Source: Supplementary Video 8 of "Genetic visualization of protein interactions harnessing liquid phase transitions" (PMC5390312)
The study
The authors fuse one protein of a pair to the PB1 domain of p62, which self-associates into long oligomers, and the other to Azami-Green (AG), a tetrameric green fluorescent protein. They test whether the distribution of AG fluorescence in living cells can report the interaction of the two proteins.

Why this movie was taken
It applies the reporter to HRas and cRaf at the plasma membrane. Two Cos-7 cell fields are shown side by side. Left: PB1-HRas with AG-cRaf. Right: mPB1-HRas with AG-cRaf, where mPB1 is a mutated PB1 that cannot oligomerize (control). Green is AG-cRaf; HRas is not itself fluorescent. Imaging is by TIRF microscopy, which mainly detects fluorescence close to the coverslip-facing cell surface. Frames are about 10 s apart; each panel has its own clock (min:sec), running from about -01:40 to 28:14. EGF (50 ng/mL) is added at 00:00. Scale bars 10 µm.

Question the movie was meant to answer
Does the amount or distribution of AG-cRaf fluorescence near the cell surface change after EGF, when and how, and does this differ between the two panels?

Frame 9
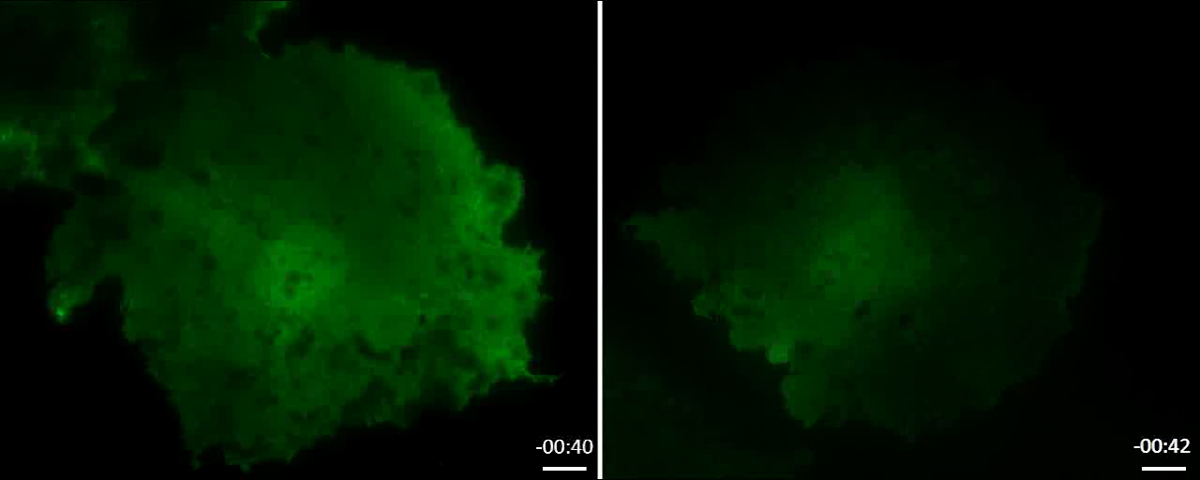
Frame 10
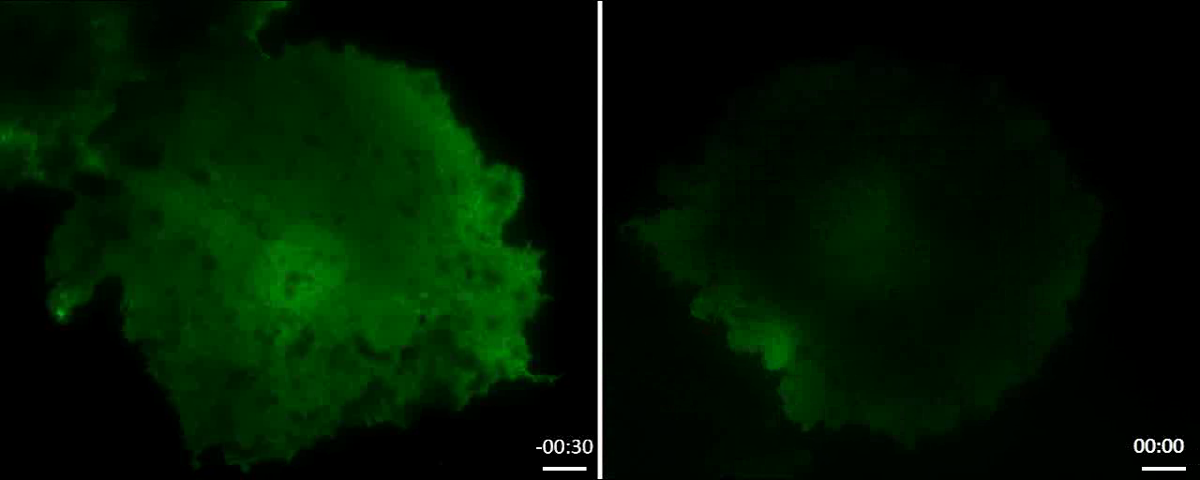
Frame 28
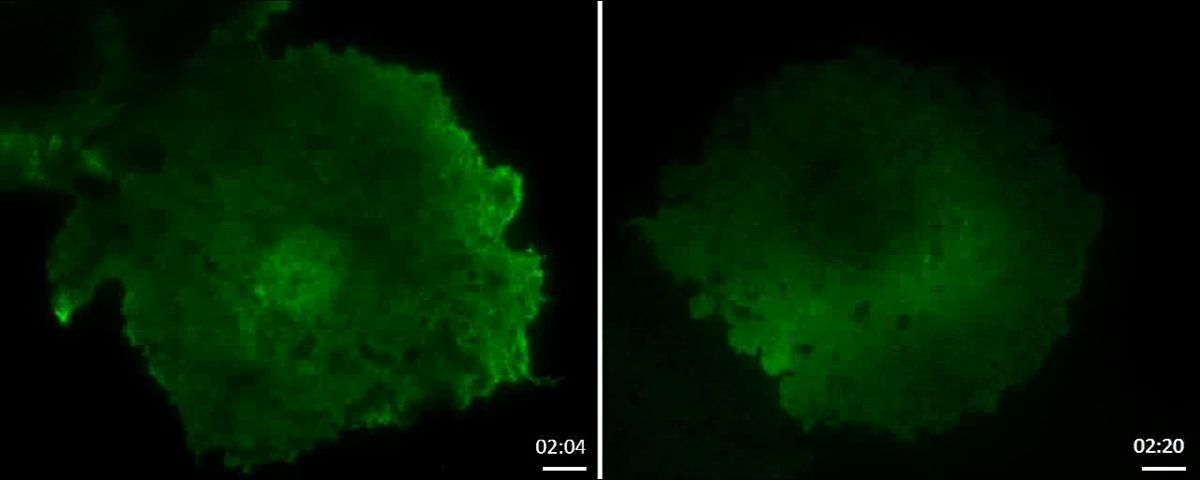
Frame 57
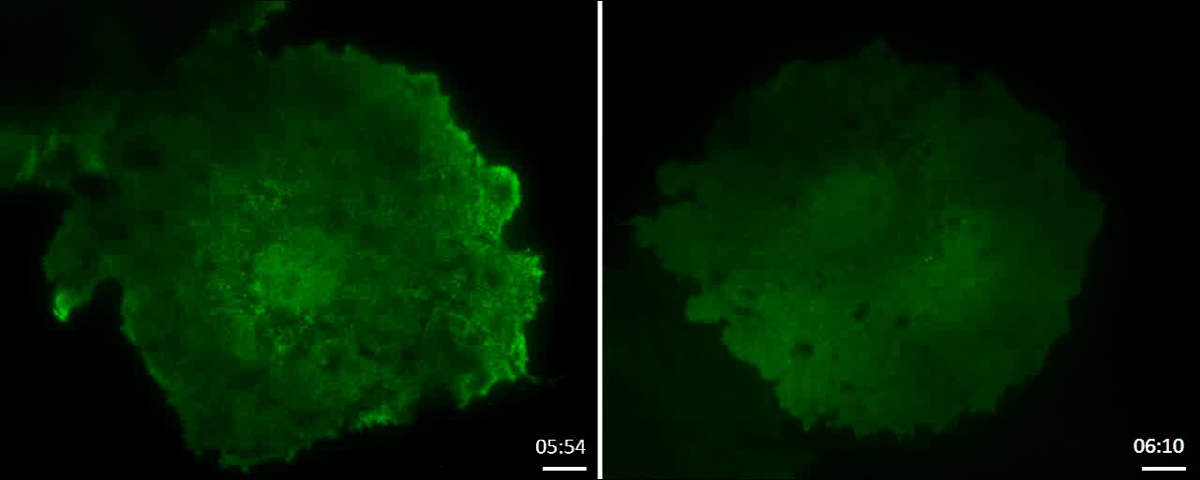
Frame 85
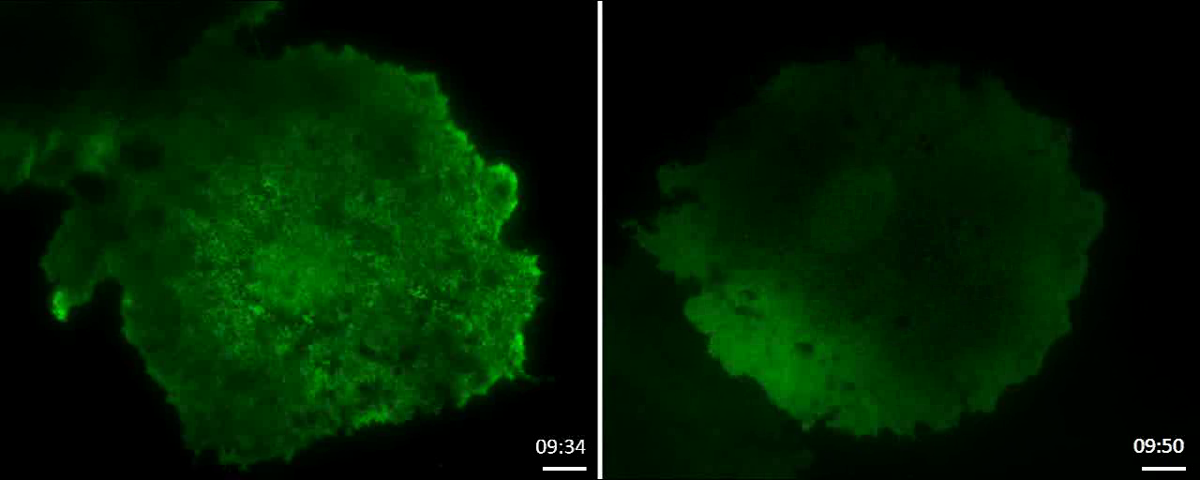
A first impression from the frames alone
AG-cRaf assembly starts at the ruffled edge and appears in the interior minutes later. Seen: AG-cRaf sharpens into strands along the ruffled margin from about 1 min after EGF. A first spot and streak beside the nuclear patch follow at about 1:34. A field of interior puncta is clear only from about 3:15 and fills the central basal surface by 9:34, while the area between margin and nucleus first dims. Established: the whole membrane meets EGF almost at once, so ligand delivery alone should not give this order. Ras activity reported at the cell periphery in COS cells is one precedent. Inference: active HRas, PB1 scaffold density or membrane composition may be set up at the edge first. Alternatively, clusters may nucleate at the edge and be carried inward, or the edge signal may be stacked ruffle membrane while the true assembly is interior and slow.

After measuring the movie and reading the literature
Raf reporter brightens at cell edge before interior
In one cell given the growth factor EGF, a fluorescent Raf fragment brightened at the thin rim within a minute while the thick middle dimmed; clusters then formed at the rim and next to the nucleus, and a Ras-free version of the reporter also starts at the rim, so the order alone is no evidence that Ras is switched on there first.

What is missing comes first. There is one HRas cell, no membrane dye, no Ras-GTP sensor, and an mPB1 panel whose focus or illumination shifts. Cause is therefore inferred; the order is what was measured.

EGF makes this Cos-7 cell redistribute AG-cRaf in two phases. In about a minute the outer rim gains 31% and the zone around the nucleus loses 17-19%, while total signal falls under 6%. Five of five margin sectors brighten, including the smooth lower-left edge, so ruffles are not required. The deepest zone dims somewhat later than the rim brightens. Clusters then grow for the rest of the movie, and total signal rises well above its starting level. So "edge bright first, middle dims, interior later" is sound for mean signal.

The date given for interior clusters is not. The video refreshes fine detail every 18 frames, and 131 of 330 tiles acquire texture exactly on a refresh frame, 40% against 6% expected. Frame 37, 03:14, is one: frame 36 is smooth blocks, frame 37 shows puncta. Interior assembly may have begun soon after the first minute. By frame 37, 18 of 69 edge tiles but 37 of 100 perinuclear-depth tiles are textured. Pooled contrast disagrees, climbing faster at the edge, so a lead is possible but unsettled.

Nor does assembly sweep inward: patches beside the nucleus precede the zone midway to the edge, and structures show no inward drift although an imposed shift is recovered.

The most useful comparison is Video 1, where rapamycin joins FRB to FKBP without Ras or EGF. In both whole cells in view puncta start at the rim, at about 2.5 min, and pooled counts reach deeper bands later while the rim brightens and the centre fades. Undercounting over thick cytosol may exaggerate this. The KRas movie shares the redistribution, but its puncta begin nearly together across zones. Rim-first puncta thus appear in one of two comparison movies. That is enough to show edge-first Ras activation is not needed, not enough to make a rule for the reporter.

I favour near-simultaneous recruitment seen through cell thickness, about 65%. A focus change at EGF addition contributes an unknown part: the lower-left halo broadens, the right one returns nearly to baseline.

The paper shows -1, 15 and 30 min and reports clusters, not order. It lists HRas as residues 1-172, lacking the lipid anchor unless a misprint. A caution about reading this reporter, of modest interest.

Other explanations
1. Ras activated, or scaffold or lipids set up, at the edge first (about 10%). For: margin leads in mean and pooled contrast. Against: rim-first order without Ras in Video 1; edge tiles not ahead, no inward front. Untested: no Ras-GTP sensor.
2. Clusters nucleate at the edge and travel inward (about 2%). Against: no inward displacement with a working positive control, perinuclear clusters before the middle zone. Untested: sub-pixel motion under compression.
3. Stacked ruffle membrane as main cause (about 8%). For: strands lie on right and top margins; the right was bright before EGF. Against: the unruffled bottom-left margin brightens 1.22 v 1.25. Untested: no membrane dye.
4. Focus or evanescent-field change at EGF addition as main cause (about 12%). For: 24 s gap and jump at frames 13-14; dark-hole contrast shifts 0.68 to 0.73 at once and 0.76 later; halo outside the bottom-left margin rises 0.29 to 0.33 (frame 28) and 0.38 (frame 37); the right panel clearly changes focus or illumination. Against: change is smooth over a minute; the right-margin halo is 0.199 before, 0.228 at frames 18-19 and 0.205 at frame 28.
5. Compression as main cause (about 3%). Explains the 3:15 date and stepwise texture, not the smooth opposite changes in regional means.

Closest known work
Nearest opened: PMC5390312, the source: same movie; clusters reported, order not. Its Video 1 shows rim-first puncta with a Ras-free pair, not commented on in the passages read. Left as new: only the measured early order in one cell and its likeness to Video 1.
PMC9593252 (opened, passages): NRas and BRAF co-clusters assemble and disassemble in about 1 min in EGF-activated melanoma cells by TIRF PALM. Same: EGF-driven Ras-Raf clustering. Differs: nanoscale, cells landing on EGF-coated glass, no artificial scaffold, no edge-to-interior order in the passages read.
PMC3898410 (opened, passages): oligomerised cRaf Ras-binding domains bind endogenous Ras-GTP. Same domain and avidity principle; differs: an inhibition study without this time course. It cites Augsten 2006 (PMC1369223; title says predominant Ras activation at the plasma membrane), which could not be opened.
PMC2916832, PMC4834570 (titles and openings only): H-Ras nanoclusters and galectin-1; not about this order.
Recalled, unverified: FRET reports of peripheral Ras activity in COS cells; searches did not find them.

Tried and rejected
Inward wave: interior order is the reverse. Inward transport: none, with a synthetic-shift check. Cell spreading: area constant. Saturation: 0 pixels at 250 or above in sampled frames through 209. Duplicate frames: frequent; clocks were read from the frames. mPB1 as timing control: unusable, its centre falls 37 to 20 by EGF addition, then rises to 61. Contrast in the outermost band: set aside, the cell boundary dominates it. A wholly edge-first Video 4: rejected, spots at frames 34-40 are similar in all zones (6-14 px 3.0 to 6.0; >40 px 2.3 to 5.2) and only then denser at the rim (17.8 v 5.0 at frame 46). Per-cell statistics in Videos 1 and 4 were not done; cells were pooled.

